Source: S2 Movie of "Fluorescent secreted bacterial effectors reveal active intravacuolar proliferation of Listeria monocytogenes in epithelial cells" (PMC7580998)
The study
The authors tag secreted bacterial proteins with FAST, a small tag that fluoresces when it binds a dye (HBR-3,5DM) added to the medium, and film infection of living human LoVo intestinal epithelial cells.

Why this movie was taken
It tests secreted FAST as a live reporter of the vacuoles in which bacteria are enclosed on entry. Left panel (A): control bacteria expressing mCherry only. Right panel (B): bacteria expressing mCherry and SP-FAST (FAST with a secretion signal). The caption does not give the strain background; the related figure used bacteria lacking the toxin listeriolysin O. Red, mCherry (bacteria); green, FAST channel (in A, non-specific signal only); blue, SiR-actin (host actin). Yellow lines in B are software tracks of individual vacuoles. Spinning disk confocal, z-stacks projected onto one plane. Printed clock 0 to 195 min after infection. Scale bar 10 µm.

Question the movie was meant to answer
Does the FAST-channel signal differ between the two panels, where does it lie relative to the bacteria, and how does it change over time?

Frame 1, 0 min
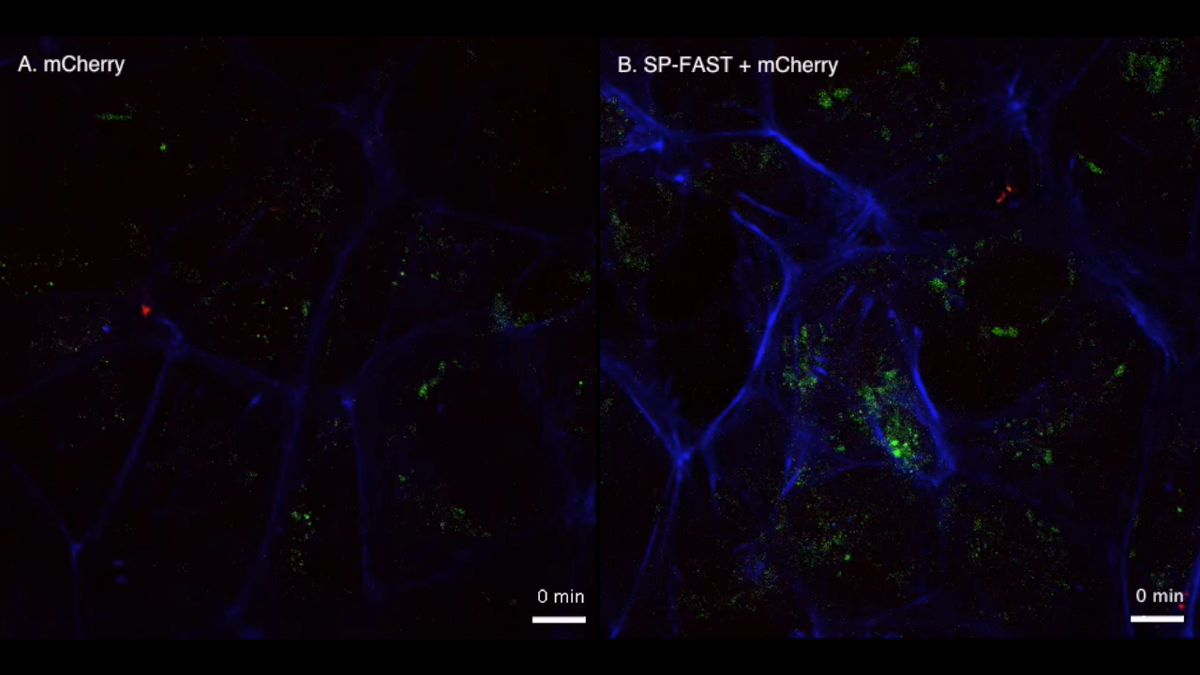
LoVo cells form an epithelial sheet, and *Listeria* are just beginning to infect it. SiR-actin outlines the cells through the filaments along their shared borders, with some stress-fibre-like bundles. In other work, *Listeria* enters such cells mainly when its surface protein InlA binds host E-cadherin, and the host membrane then closes around the bacterium as a vacuole. The toxin listeriolysin O normally helps break that vacuole; if this strain lacks it, as in the related figure, bacteria should stay enclosed longer.

The experiment asks whether bacteria exporting FAST fill that compartment. SP-FAST should leave through the Sec pathway and fluoresce wherever it meets membrane-permeant dye: trapped in a closed vacuole it should build up, but released into medium or cytosol it should dilute away. mCherry stays inside the bacteria and marks their position.

At 0 min only a few bacteria are present, one near a cell junction in the control and a small pair in B, and none has a FAST halo. Both panels already show granular FAST-channel patches in host cells, away from bacteria. The brightest cluster, in one B cell, contains no visible mCherry, so it is probably dye or autofluorescence in host organelles rather than secreted FAST. That is the baseline any vacuole signal must exceed. Whether these bacteria are inside cells yet cannot be told from a projection.

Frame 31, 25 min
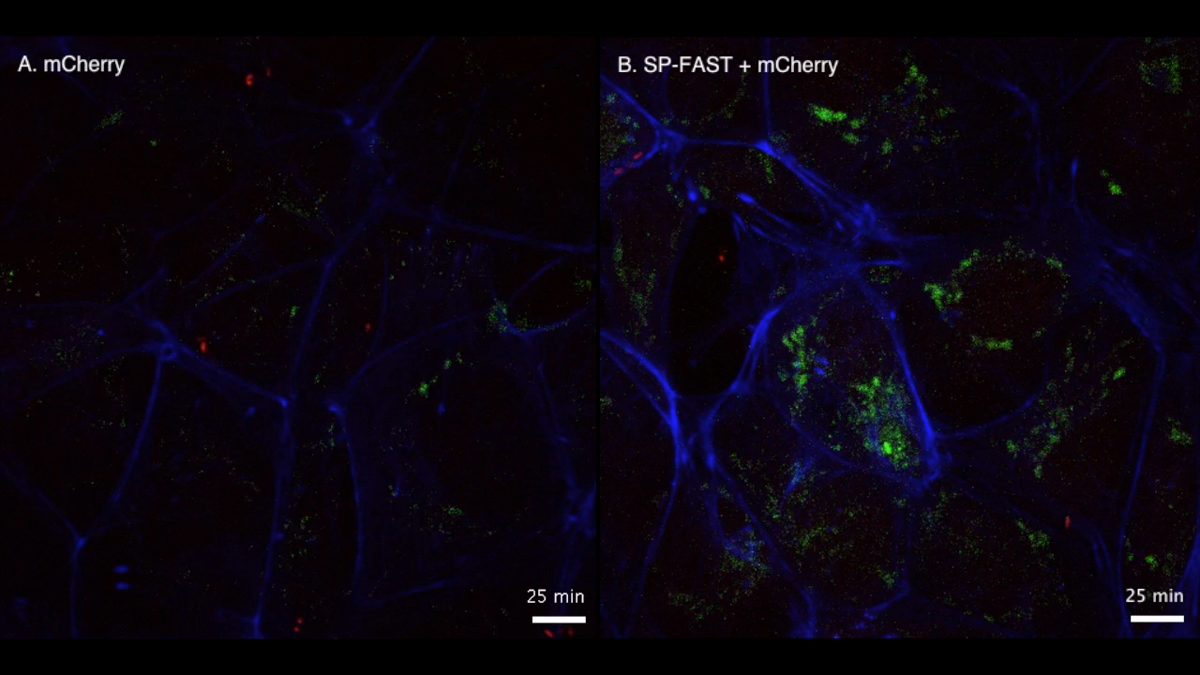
Bacteria are reaching the epithelium in both panels, but none yet shows the trapped FAST pool expected of a closed vacuole. Scattered mCherry rods and pairs appear at different places at each time point, and I cannot follow any one bacterium across successive 5 min samples. They are probably still drifting over the cells or touching them briefly, since a bacterium held in a vacuole should persist and move slowly. A few bacteria in B carried specks of FAST-channel signal at 20 min, but these were gone by 25 min. They could be chance overlap with background, or a little FAST at the bacterial surface.

Most host-cell patches in B hold their positions without mCherry and have become brighter and more clumped, some ringing what is probably a nucleus, while A stays dim. More dye in host organelles remains likelier than bacterial FAST. In one cell a branched FAST-channel strand about 20 µm long lights up at 10 min alone, with no bacterium, so host structures can also flash in this channel.

The largest change is in the host sheet. A dark area without actin in B, probably a cell-free gap, shrinks from about 600 to under 400 µm² as the bordering cells advance and a thin actin strand divides it. No link to bacteria is visible.

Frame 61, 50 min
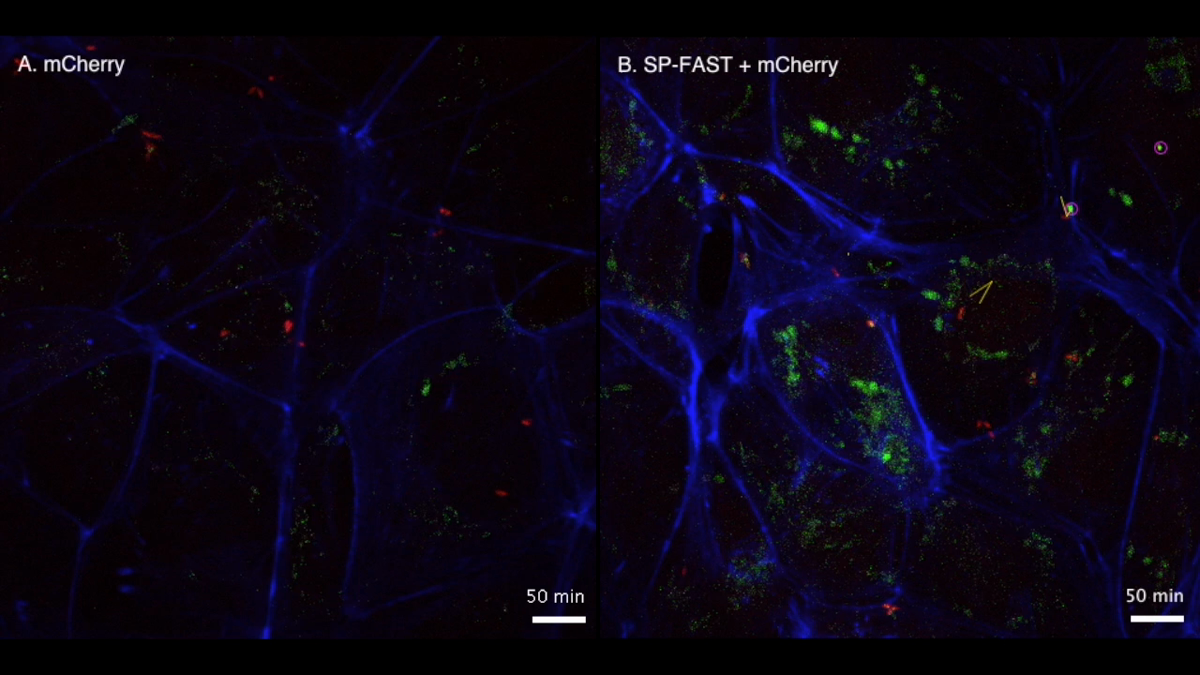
Some of the SP-FAST bacteria now carry FAST signal at their own position, which fits secreted tag starting to collect around them, perhaps in newly closed entry vacuoles. More mCherry bacteria lie over the cells in both panels, so attachment and probably entry are under way. In B, several rods have shown overlapping FAST and mCherry since 30 min. In A, bacteria remain mCherry only, with occasional specks from background patches.

The best candidate sits beside an actin-rich junction. It moves about 4 µm between 40 and 45 min, then only 1–2 µm, and by 50 min a compact, bright FAST spot lies against the mCherry. Slowing just as FAST appears suggests a bacterium being held, but surface-bound FAST could look similar, and the projection cannot show enclosure. Other tracks end within about 10 min, through movement, loss of signal or failed tracking.

Host-cell patches in B stay largely fixed and now brighten only slightly, further separating them from bacterial signal. One left-edge host cell does flash a bright FAST-channel strand at 35 min without mCherry, so brightness alone does not mark a bacterium. The gap in B's sheet has closed to about a fifth of its starting area as its actin-rich borders drew together, with no clear link to infection.

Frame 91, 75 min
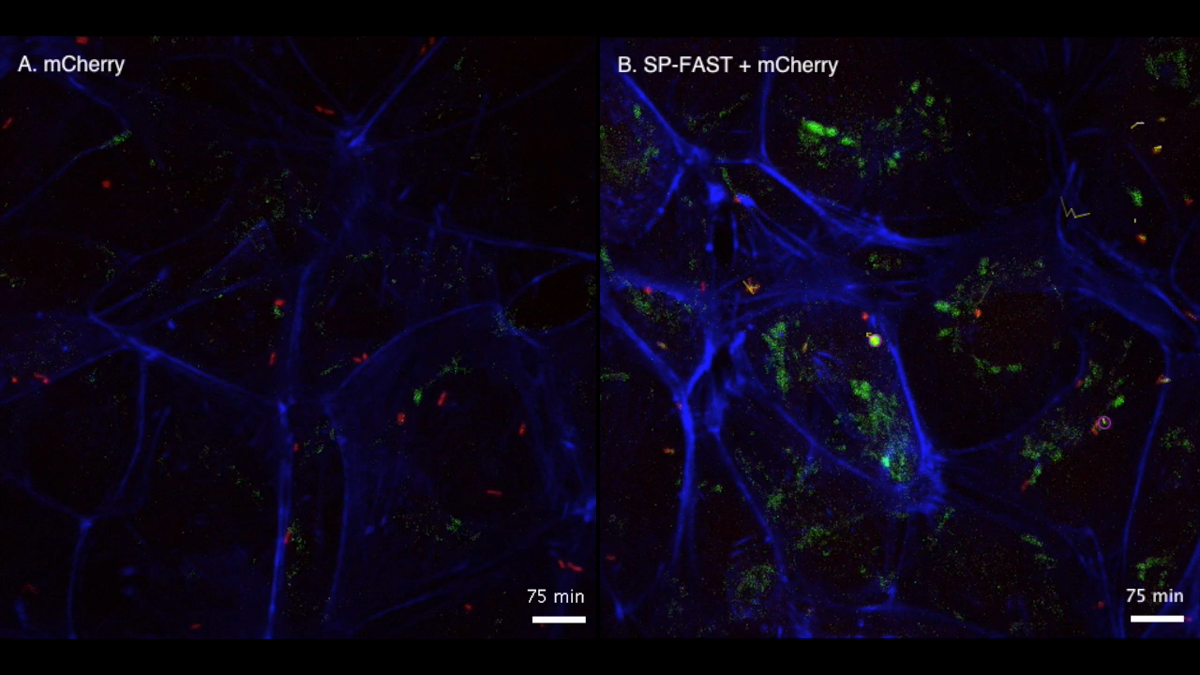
SP-FAST bacteria now gather tag in compact pools, and one appears to sit in a closed compartment that retains it. At 50 min this bacterium lay beside an actin-rich cell border with mCherry and little FAST. By 55 min a compact, rounded FAST signal covered it, and this has stayed near the display maximum through 75 min while drifting only about 2 µm. Such a fast rise followed by retention fits membrane sealing around the bacterium, so that exported FAST builds up instead of diluting away. The persistence argues against rupture so far, though the projection shows no membrane.

Other pools are briefer. The junction candidate from 50 min holds a bright pool at 55 and 60 min, then both its FAST and its mCherry are missing from the site at 65, so the bacterium left or moved out of the imaged volume rather than only losing its tag. Beside the gap in the sheet, a pool at 55 min becomes a weaker FAST-positive rod that stays near the same place. Rod-shaped overlap elsewhere in B could be tag at the bacterial surface or in tight or newly forming vacuoles.

Over 50–75 min roughly two thirds of B's bacteria carry FAST, against none of the growing number in the control, which ties the signal to SP-FAST. B's gap is now only a slit.

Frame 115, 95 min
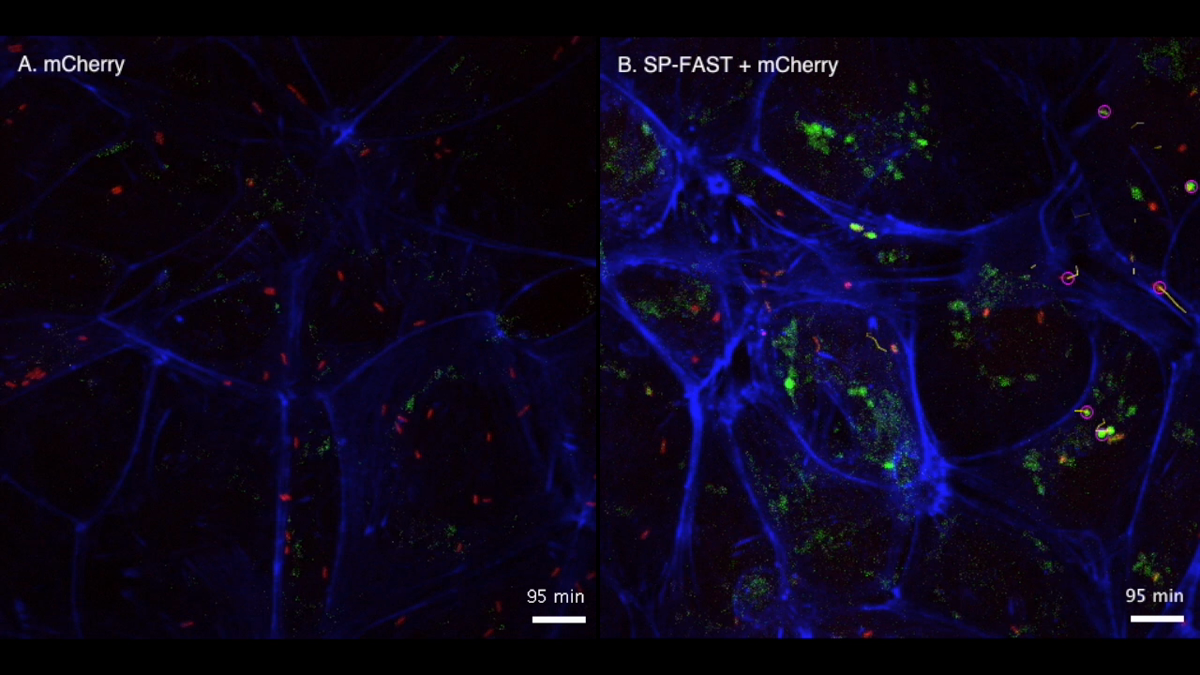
The brightest vacuole candidate in B has lost its trapped FAST, probably because its membrane opened and the tag diluted into the cytosol. Its rounded signal held through 85 min, fell to about half by 90 and to a third by 95, while an mCherry bacterium stayed within 1–2 µm of the same place. Departure or drift out of the imaged volume is therefore unlikely, and host-cell patches do not dim, though FAST degradation remains possible. A hold of about 30 min is long for *Listeria*: in HeLa cells escape takes minutes (PMC9973280). If listeriolysin O is missing here, rupture could still occur, since in some human epithelial lines a bacterial phospholipase opens vacuoles without it (PMC10576769).

Meanwhile, more SP-FAST bacteria gain compact FAST signals, suggesting asynchronous entry. A pair beside an actin-rich border appears at 90 min already bright, and others near a perinuclear patch persist from 80–85 min. Another spot, bright at 85–90 min, is gone by 95, so compartment lifetimes probably vary. In the host cell of the collapsed pool, a round FAST body with no mCherry appears at 95 min, so roundness alone does not identify a bacterial vacuole.

Control bacteria multiply or keep arriving, yet none shows such a cycle of filling and loss.

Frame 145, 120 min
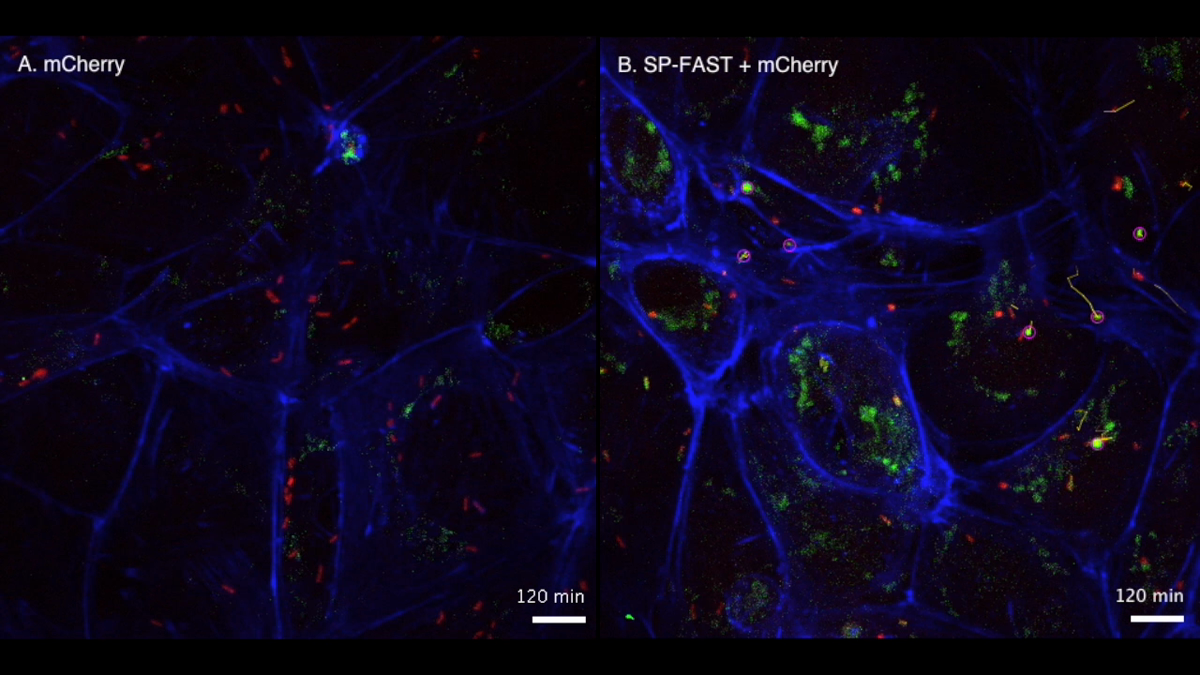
SP-FAST bacteria keep cycling through filling and loss of tag, out of step with one another, as expected if separate vacuoles close and open at different times. The pair beside the actin-rich border drops to about half by 100 min and shows mostly mCherry from 105, so its trap held tag for only about 10 min. Its mCherry stays, and host-cell patches do not dim then, so local rupture is likelier than a shared dip in signal.

The bacterium whose pool collapsed by 95 min can still be followed. It moves about 10 µm down the cell margin by 120 and regains moderate, rod-shaped FAST from 105, perhaps tag at its surface or in a tight or resealed compartment. Loss of the round pool therefore does not end its FAST signal.

Other bacteria are filling. Beside another actin-rich border, a round FAST pool appears between 110 and 115 min and persists at 120. A tracked bacterium gains FAST while moving roughly 9 µm. One near a perinuclear patch stays bright at 120, suggesting longer retention. One bacterium overlaps SiR-actin from 105 to 115 min, then shows more FAST and less actin, perhaps after entry, though ActA-driven actin is possible.

In the control, a rounded, actin-rich body about 8 µm wide with granular FAST-channel signal forms by 110 min around an mCherry bacterium, probably a rounding cell or fragment. Nonspecific signal can thus lie beside a control bacterium, but no control bacterium gains a compact round pool.

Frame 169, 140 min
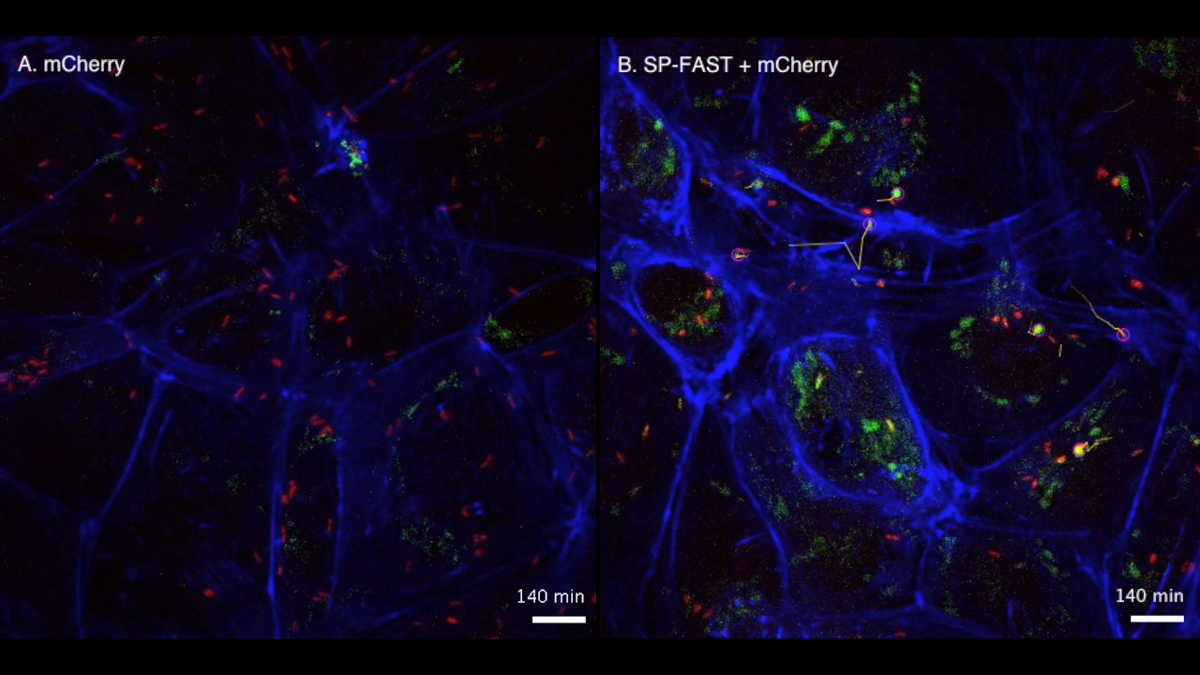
SP-FAST bacteria still form separate compartments that hold tag for very different times. The round pool beside the upper actin-rich border, filled since about 115 min, stays bright through 135, then by 140 leaves only a dimmer, more spread signal over a remaining mCherry bacterium, so it lasted roughly 20–25 min. Other pools stay bright over that step, which makes a local vacuole opening likelier than a general dip in signal. A new pool next to another actin-rich border appears by 130 min and persists.

Of the two pools near perinuclear patches, the upper holds throughout. The lower drops to about half at 135 min while its mCherry stays bright, then is full again at 140. Rapid leak and refilling, or a shift of the tag in depth, could explain this, so a loss seen in one sample is not proof of lasting rupture. The bacterium that had moved 9 µm shows little FAST from 130 min, perhaps after rupture. Another track jumps about 11 µm in 5 min and may link different bacteria.

Inside one host cell's outline, two FAST-positive rods turn but stay nearby for 20 min without rounding, fitting tag at their surface or in tight vacuoles; one is the bacterium whose round pool collapsed by 95 min. mCherry bacteria with little FAST gather around other cells, through arrival or replication. Control bacteria also increase, still without FAST pools.

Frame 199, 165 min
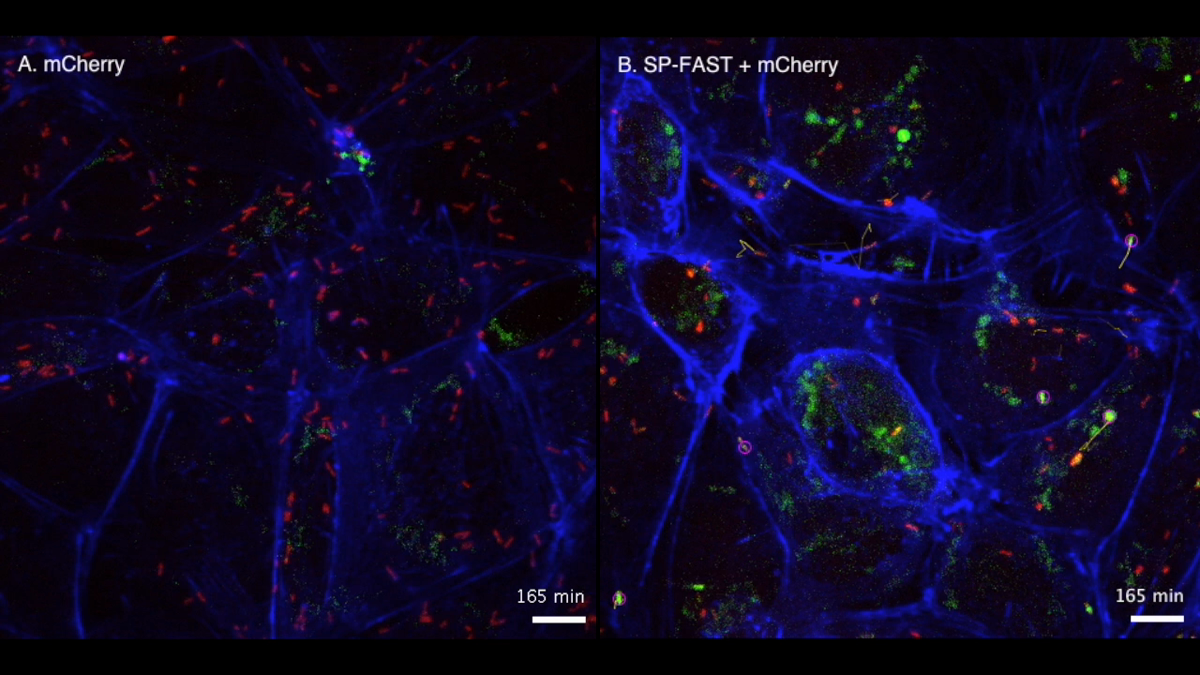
The longest-held compartments in B now lose or shift their tag while others form elsewhere, so filling and loss remain local and asynchronous. The pool beside the actin-rich border is gone by 145 min, and the upper perinuclear pool by 155. The lower one, held for about an hour apart from a dip at 135, dims at 145–150; its track then continues in steps of about 2–3 µm to a bright pool some 6 µm away at 155–160. mCherry bacteria remain near the old site, so the track may join two vacuoles rather than show one travelling. The bacterium that had moved 9 µm regains a bright FAST signal at 145 and loses it again by 150, leaving mCherry, so its earlier loss was reversible.

New FAST pools persist from about 155 to 165 min at several sites, fitting fresh entry or resealing around bacteria.

In one cell, a round FAST-channel body appears by 155 min and swells from about 1.9 to 2.5 µm by 165. No bacterium is resolved inside, but an mCherry bacterium lies against it at 160 and 165. It could be a spacious vacuole with the bacterium at its side, or a host organelle collecting dye.

Control bacteria keep increasing, probably by replication plus arrival, still without comparable pools. In B's host sheet, the two actin cables beside an actin-poor zone have been drawing apart since about 140 min, perhaps as cells retract.

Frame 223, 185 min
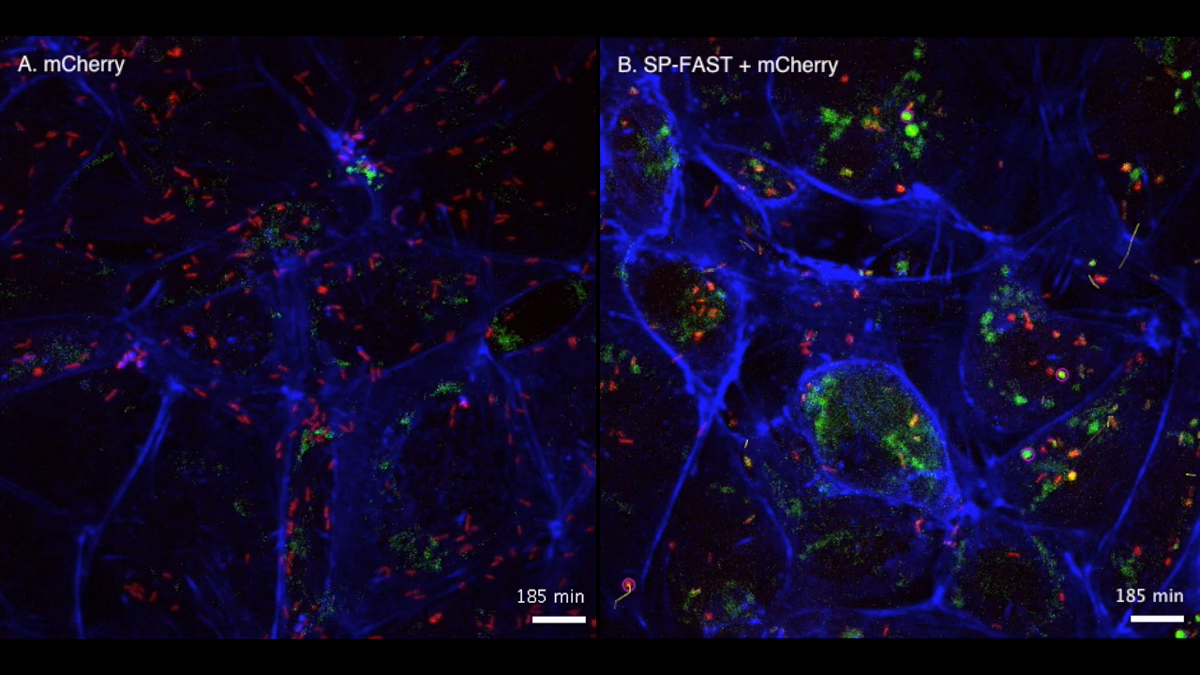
Vacuoles around SP-FAST bacteria keep opening and forming side by side. The clearest loss is at the cell edge in B's lower corner: a tracked bacterium still carries FAST at 170 min, but by 175 shows mostly mCherry and stays so through 185. The bacterium outlasting its tag fits vacuole rupture better than its departure. A tracked doublet, left of the large oval cell, is FAST-bright at 170–175; its track then ends, but FAST-positive bacteria remain 2–3 µm away through 185, only moderately dimmer, so the end of the track is not a rupture. The large pool in the heavily infected right-hand cell shrinks and fades from 170, while a nearby FAST-positive bacterium persists and new pools appear by 185.

The swollen FAST body noted at 165 is slightly smaller at 170 and missing at 175. One round body is present near the site at 180 and two at 185, about 1.8 and 2.4 µm wide, each touching mCherry. Repeated contact with bacteria makes a bacterial source more plausible, but continuity is unproven.

mCherry bacteria accumulate within one small host cell in B, through replication or arrival. In the control, a growing cluster at a cell junction overlaps bright SiR-actin that was not there before the bacteria, possibly ActA-driven recruitment in the cytosol, yet it gains no FAST pool.

